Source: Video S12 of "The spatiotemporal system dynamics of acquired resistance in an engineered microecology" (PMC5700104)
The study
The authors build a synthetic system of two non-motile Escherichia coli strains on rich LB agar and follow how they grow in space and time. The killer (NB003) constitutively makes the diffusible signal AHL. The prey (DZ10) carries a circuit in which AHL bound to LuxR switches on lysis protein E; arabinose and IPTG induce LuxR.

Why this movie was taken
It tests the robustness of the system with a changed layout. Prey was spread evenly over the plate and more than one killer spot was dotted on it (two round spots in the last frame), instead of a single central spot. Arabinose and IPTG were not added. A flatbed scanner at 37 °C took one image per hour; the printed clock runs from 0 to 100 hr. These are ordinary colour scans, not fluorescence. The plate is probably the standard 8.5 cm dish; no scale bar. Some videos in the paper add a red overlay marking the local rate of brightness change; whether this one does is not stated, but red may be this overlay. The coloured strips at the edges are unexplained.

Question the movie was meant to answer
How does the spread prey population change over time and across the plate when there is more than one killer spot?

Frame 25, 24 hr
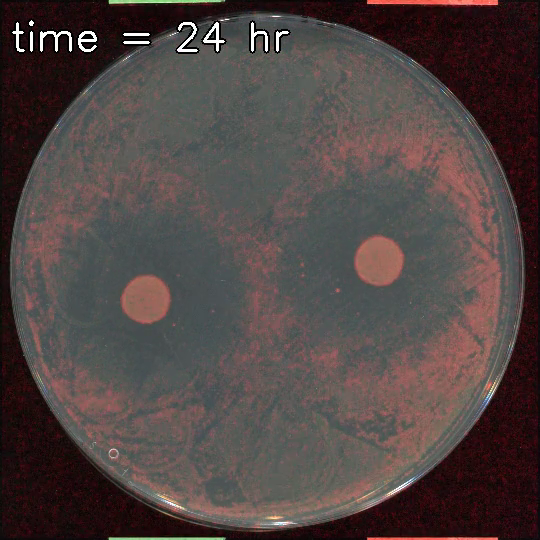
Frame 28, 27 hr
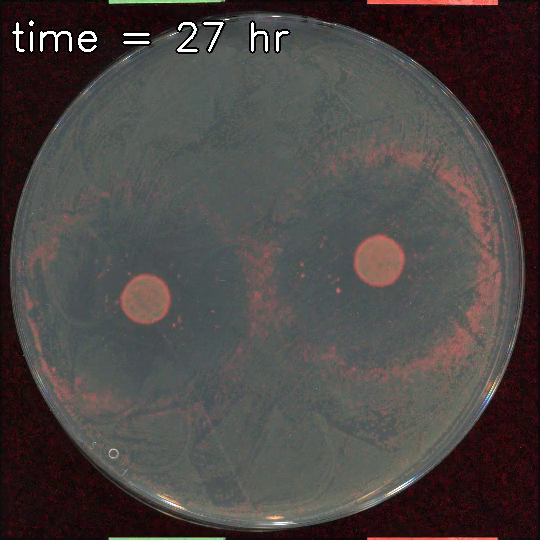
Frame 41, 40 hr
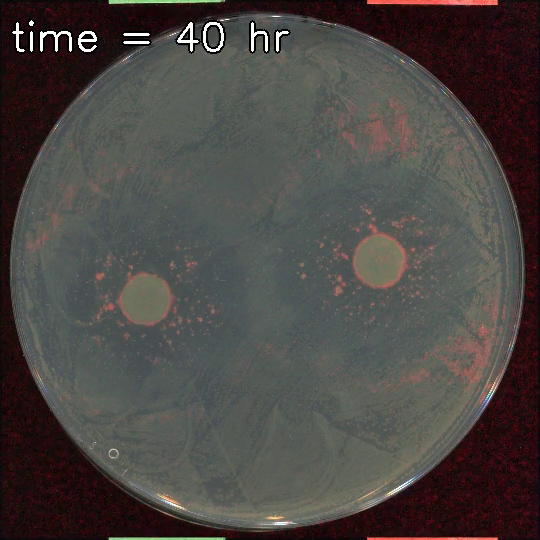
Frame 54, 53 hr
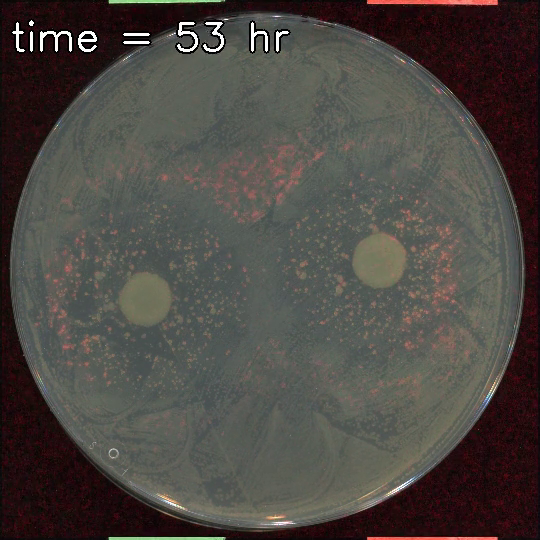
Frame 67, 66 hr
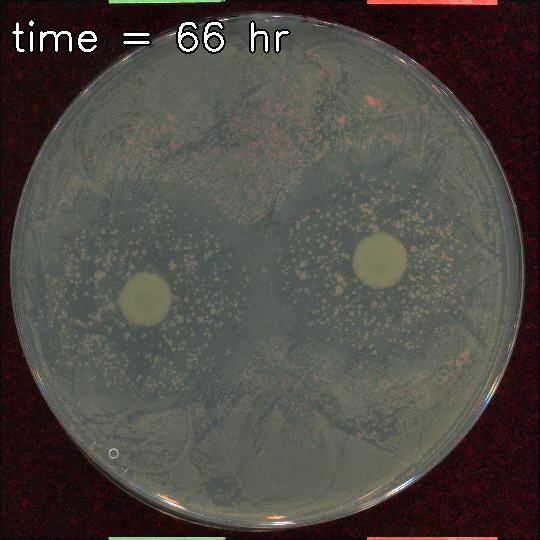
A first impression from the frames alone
Late regrowth appears to replay the dimming wave, site by site, about 20 hr later. The notes say regrowth starts where dimming started, but the match looks wider. The lawn above the midline is marked near 31 hr and regrows as grains near 51-53 hr. The lawn below the midline is marked near 34 hr and again near 54-60 hr. The upper left and lower right flanks are marked near 37-40 hr and again near 57-62 hr. The upper right patch is marked near 40-42 hr and again near 57-68 hr. A similar lag at several sites would point to a local timer: cells die or leak, then a surviving minority (lysis-resistant, or starvation-adapted as in GASP) needs a fixed time to grow to visible density on what was released. A direct nutrient or AHL front would not obviously give a constant delay. The times are read by eye from hourly frames, and calling the first event a loss rests on the notes' brightness reading.

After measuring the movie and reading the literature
Lawn dims, then regrows about a day later
On one plate a wave of dimming crosses the bacterial lawn and grainy regrowth follows roughly the same path about 24 hours later, but lawn that hardly dimmed regrows at similar times and other plates show different or uneven delays, so a clock started by local dimming is not supported.

What cannot be tested comes first: scans do not show whether dimming is death or whether regrown grains are resistant, and no one killed a patch at a chosen time. The one timing rule that can be tested, a fixed local clock, came out against.

On this plate non-motile prey bacteria form a lawn around two killer spots. The first reader saw the lawn change twice at each site, about 20 hours apart. Both events are real. Green-channel maps, little affected by the red overlay, show brightness loss starting above the midline at 28-30 hr and reaching the upper right by about 42 hr. Later the lawn brightens and turns grainy, about three times more than on a plate of resistant prey. Within the plate the replay is fair: correlation 0.74 by pixel, 0.51-0.57 by block after background subtraction, with 64 of 87 dimmed blocks lagging 20-28 hr. The lower right lags 25-41 hr.

The clock fails on three counts. First, 35 of 37 upper blocks that hardly dimmed also regrew, and the 29 that could be matched for distance regrew about 2 hr earlier than dimmed ones. Second, on plate S14 dimming is nearly simultaneous while regrowth creeps outward, stretching the lag from 28 to 42 hr by grain. Third, on plate S13 loss and regrowth times are unrelated. Plate S4 has a flat grain lag near 31 hr, but with radius removed the link nearly vanishes (0.14). So one of three further killer plates shows a steady lag.

The simplest account is two outward fronts from a common origin, the second set by distance from the killers and plate conditions. Three results pull the other way. In S12 loss time still predicts regrowth after distance and density (partial 0.53). Dimmed blocks gained twice as much as hardly dimmed ones. And S14's loss is only modestly larger than scanner flicker on S6, so that plate is weaker evidence than S13. Local density, drying or nutrient release may matter.

The paper already describes a 'ring of death' followed by colonies and plots both fronts for S4 in Fig. 2C, without measuring the lag. Lysis and regrowth with the same lysis gene and growth on dead neighbours are known in liquid. Viable counts at one site before, between and after the fronts, and killing a patch on purpose, would settle whether local death times regrowth.

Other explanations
1. Local timer (death or leakage, then fixed-time growth of a minority). For: S12 slope near 1, 64/87 blocks within 20-28 hr, S4 flat grain lag. Against: S13, S14, regrowth of 35/37 hardly dimmed upper blocks, lag drift in lower right, median grain lags of 24, 31, 29 and 34 hr on S12, S4, S13, S14. Fixed clock about 7%; weaker local influence on timing or amount about 20-25% (can coexist with the main reading).
2. Shared local cause such as spread density, nutrients or drying sets both times. For: residual correlation beyond distance. Against: lawn brightness at 25 hr predicts regrowth weakly (rho -0.32). About 20%.
3. Scanner drift, overlay or compression. Flicker is real: S6 passes the loss threshold in 60 blocks and, after background subtraction, 194 of 341, so thresholds alone are not specific. Against as a full account: S12 and S4 loss is a moving, coherent front, also in S4's overlay-free panel. Under 5%.
4. Ordinary late maturation. S6 gain is about a third of that in S12. About 5%.

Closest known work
PMC5700104 (opened), the nearest: same plates, wave then resistant colonies, both fronts in Fig. 2C. Left as new: only the measured lag, its failure to hold across plates, and that hardly dimmed lawn regrows too.
PMC2912849 (opened in part): E-protein suicide circuits give repeated lysis and regrowth in liquid, with or without AHL; no spatial fronts.
PMC5296608 (opened in part): starving E. coli survivors grow on nutrients from dead cells, limited by density; liquid, no circuit.
PMC4183559 (opened in part): rpoB and rpoS mutants grow on ageing colonies using acetate; no wave, 7 days.
PMC13196028 (abstract only): phage lysis speeds growth of surviving E. coli; no lawn.

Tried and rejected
Time of steepest gain: noisy, affected by scanner jumps. Regrowth search starting at each pixel's loss time: builds in correlation, replaced by fixed windows. 25% onset: less constant. Loss threshold alone: not specific on S6. Subtracting the black surround does not remove plate flicker and lowers the S12 correlation. A first S5 run crashed because its wave comes too late. Searches for a lawn death wave with lagged regrowth found no match. My earlier draft called the upper undimmed lawn 'in step' from 13 blocks chosen by eye-set limits; the matched count above replaces it.

